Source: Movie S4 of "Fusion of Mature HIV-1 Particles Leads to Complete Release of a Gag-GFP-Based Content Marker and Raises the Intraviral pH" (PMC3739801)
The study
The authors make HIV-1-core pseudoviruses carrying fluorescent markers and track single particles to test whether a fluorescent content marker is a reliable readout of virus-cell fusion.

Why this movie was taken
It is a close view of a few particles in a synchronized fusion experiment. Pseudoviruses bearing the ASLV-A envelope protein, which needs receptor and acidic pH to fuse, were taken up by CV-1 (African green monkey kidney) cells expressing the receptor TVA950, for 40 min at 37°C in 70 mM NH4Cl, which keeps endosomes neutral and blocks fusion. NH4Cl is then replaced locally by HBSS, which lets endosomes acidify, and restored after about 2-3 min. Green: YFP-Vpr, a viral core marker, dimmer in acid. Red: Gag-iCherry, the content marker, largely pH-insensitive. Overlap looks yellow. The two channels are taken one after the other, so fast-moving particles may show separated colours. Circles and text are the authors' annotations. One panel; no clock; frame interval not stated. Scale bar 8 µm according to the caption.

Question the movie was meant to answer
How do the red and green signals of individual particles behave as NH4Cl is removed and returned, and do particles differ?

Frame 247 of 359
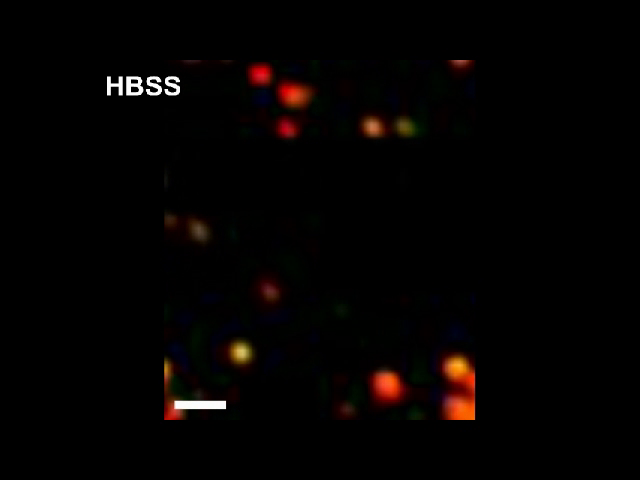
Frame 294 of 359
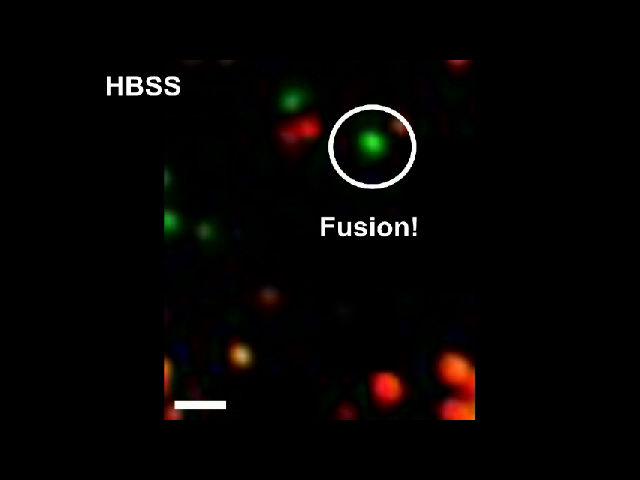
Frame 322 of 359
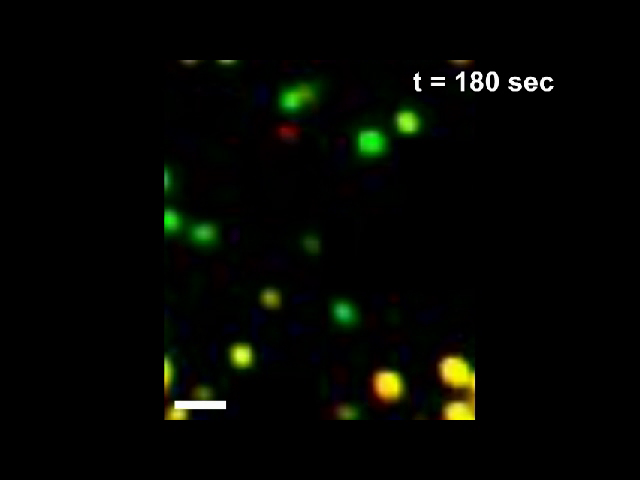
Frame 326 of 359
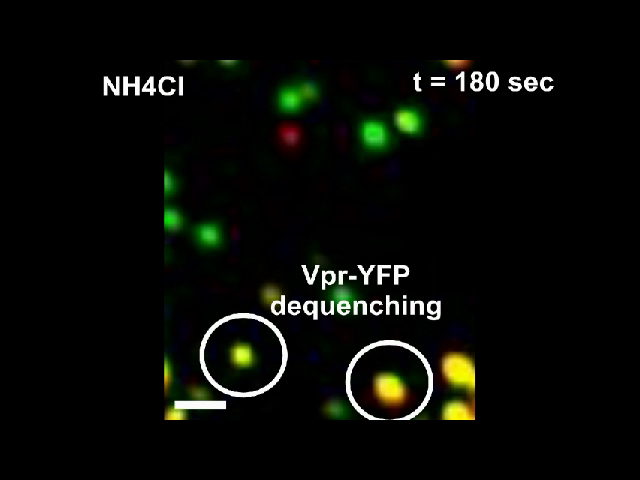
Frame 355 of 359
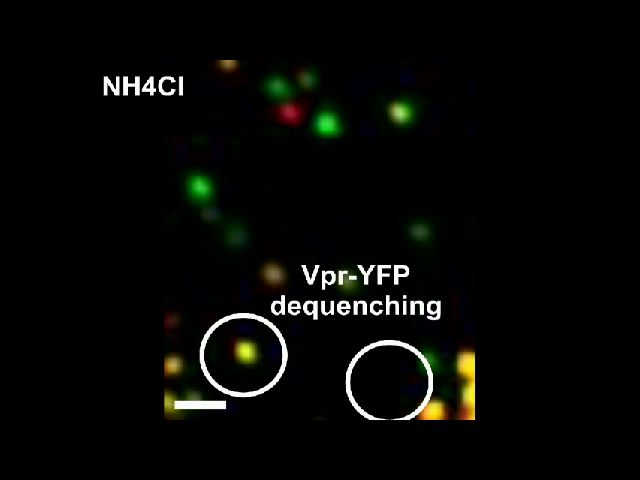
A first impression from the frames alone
A virus loses its content while its core stays in acid. Seen: iCherry disappears between about frames 263 and 274 but YFP-Vpr stays dim through frame 314. It brightens strongly only when NH4Cl returns, with no iCherry regained. The fused virus, in contrast, brightens during HBSS. Inference: the virion membrane may have leaked or lysed inside an acidic endosome. A brief fusion pore that closed and left the core to re-acidify is an alternative. By content loss alone this would be counted as fusion.

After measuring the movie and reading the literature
One virus empties, but its core stays dim
One virus in one movie abruptly loses most of its red content marker while its acid-sensitive green core stays dim, and the core brightens about threefold or more only when ammonium chloride neutralises the cell's acidic compartments.

This rests on one particle. Of three red-loss events I tracked in Movie S4, one leaves the core mostly quenched; no other movie gives a confirmed repeat, and the controls that would settle the cause do not exist in this material.

In this assay a virus that fuses with its endosome spills red content into the cytosol, and its green core, now at cytosolic pH, brightens. The annotated virus and an edge neighbour do this, reaching 0.88 and 0.56 of their NH4Cl brightness while still in HBSS. The particle at the left does not. Its red falls from 69 to 23 between neighbouring images near frame 265, while three unfused particles show no step. Its green rises a little, peaks at 62, and mostly fades over the next 35 s; it jumps from 29 to 111 in one image when NH4Cl returns. The core was still there and was probably somewhere acidic.

Several measurements soften this. Red was already sagging before the drop, and a little may remain. The green step exceeds that of two unfused particles by only about two standard errors, although no other time point gives as large a relative step. One unfused control sits at 0.54 of its NH4Cl level, so this fraction alone does not sort fused from unfused. In the same movie a red object visibly separates from a green one, so two superimposed objects stay possible, although no red spot is seen leaving the target.

The cause is untested. Lysis in a small endosome fits poorly, because freed iCherry should stay as a spot. Two readings remain level: fusion into a large internal endosomal compartment, or a pore that closed after the content escaped. The source paper infers closing pores for particles that kept their content (Fig. 8B, S5). The same group's 2012 paper reports 3 of 14 core-release events in TVA950 cells whose core marker recovered only after NH4Cl, read as release into endosomes.

In Movie S3 the one promising candidate regains its red, so I withdraw it; the automated sorting there is too contaminated for a rate.

Figure 6C shows what appears to be this particle as an unmarked dim green spot, but no trace or sentence covers it. The observation stands for one particle. It adds an unplotted example of behaviour already reported by this laboratory, and suggests, without proving, that content loss alone need not mean the core reached the cytosol. Raw traces with a membrane dye would decide.

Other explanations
1. Two superimposed objects, the red one leaving (about 15%, raised on re-check). For: particles meet near this spot at frames 211-222, and elsewhere in this movie a red object visibly separates from a spot that is left green, dim in HBSS and bright in NH4Cl (frames 282-322). Against: target yellow before HBSS, no red spot leaving. Leaving the focal plane is untested.

2. Ordinary fusion into cytosol still acidic (about 14%). For: Fig. 7A, complete release, also rises again at NH4Cl. Against: target green does not climb afterwards, and a neighbour about 5 µm away rises from about 22 to 106 at frame 289. Whether they share a cell is unknown.

3. Lysis or leakage inside the endosome, the first reader's main reading (about 13%). For: the paper plots endosomal pH near 6.0 and intraviral pH near 5.6, so opening to the lumen would raise YFP slightly (inference). Against: acid-resistant iCherry freed into a small closed endosome should remain a spot. Not tested directly.

4. Defocus, bleaching or compression as the whole cause (about 5%). Against: spot width and unfused particles. For a contribution: red sag before the event and colour-compression noise in weak green.

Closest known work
Nearest, opened: PMC3349758. Same: lab, ASLV-A Env, CV-1/TVA950, NH4Cl arrest and 2-min HBSS; in 3 of 14 TVA950 separation events (and nearly all of 18 in TVA800) the core marker recovered only after NH4Cl, read as release into endosomes. Differs: Gag-GFP core with DiD, partial content loss, visible core separation. 

PMC3739801 (source, opened): partial YFP recovery read as pore closure, in particles that kept iCherry.

Search results only, not opened: PMC3024281, PMC4065388, PMC9410554.

Left as new: one unplotted example with content and core in separate colours. No new mechanism.

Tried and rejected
S3 repeat: claimed as tentative in my first version, withdrawn because its red returns. 'Neighbour brightens fully': corrected to about 0.56 of its NH4Cl level. HBSS-end fraction as a fusion score: weakened, since one unfused control holds 0.54. 'Small lasting green gain': narrowed to a small gain that mostly fades. Missed large YFP spike: none among sampled images; one shorter than 2.2 s is not excluded. Colour wobble at frames 247-250 not used as a flicker, because colour compression changes there. Lower-left and green-only values under annotation text were discarded.

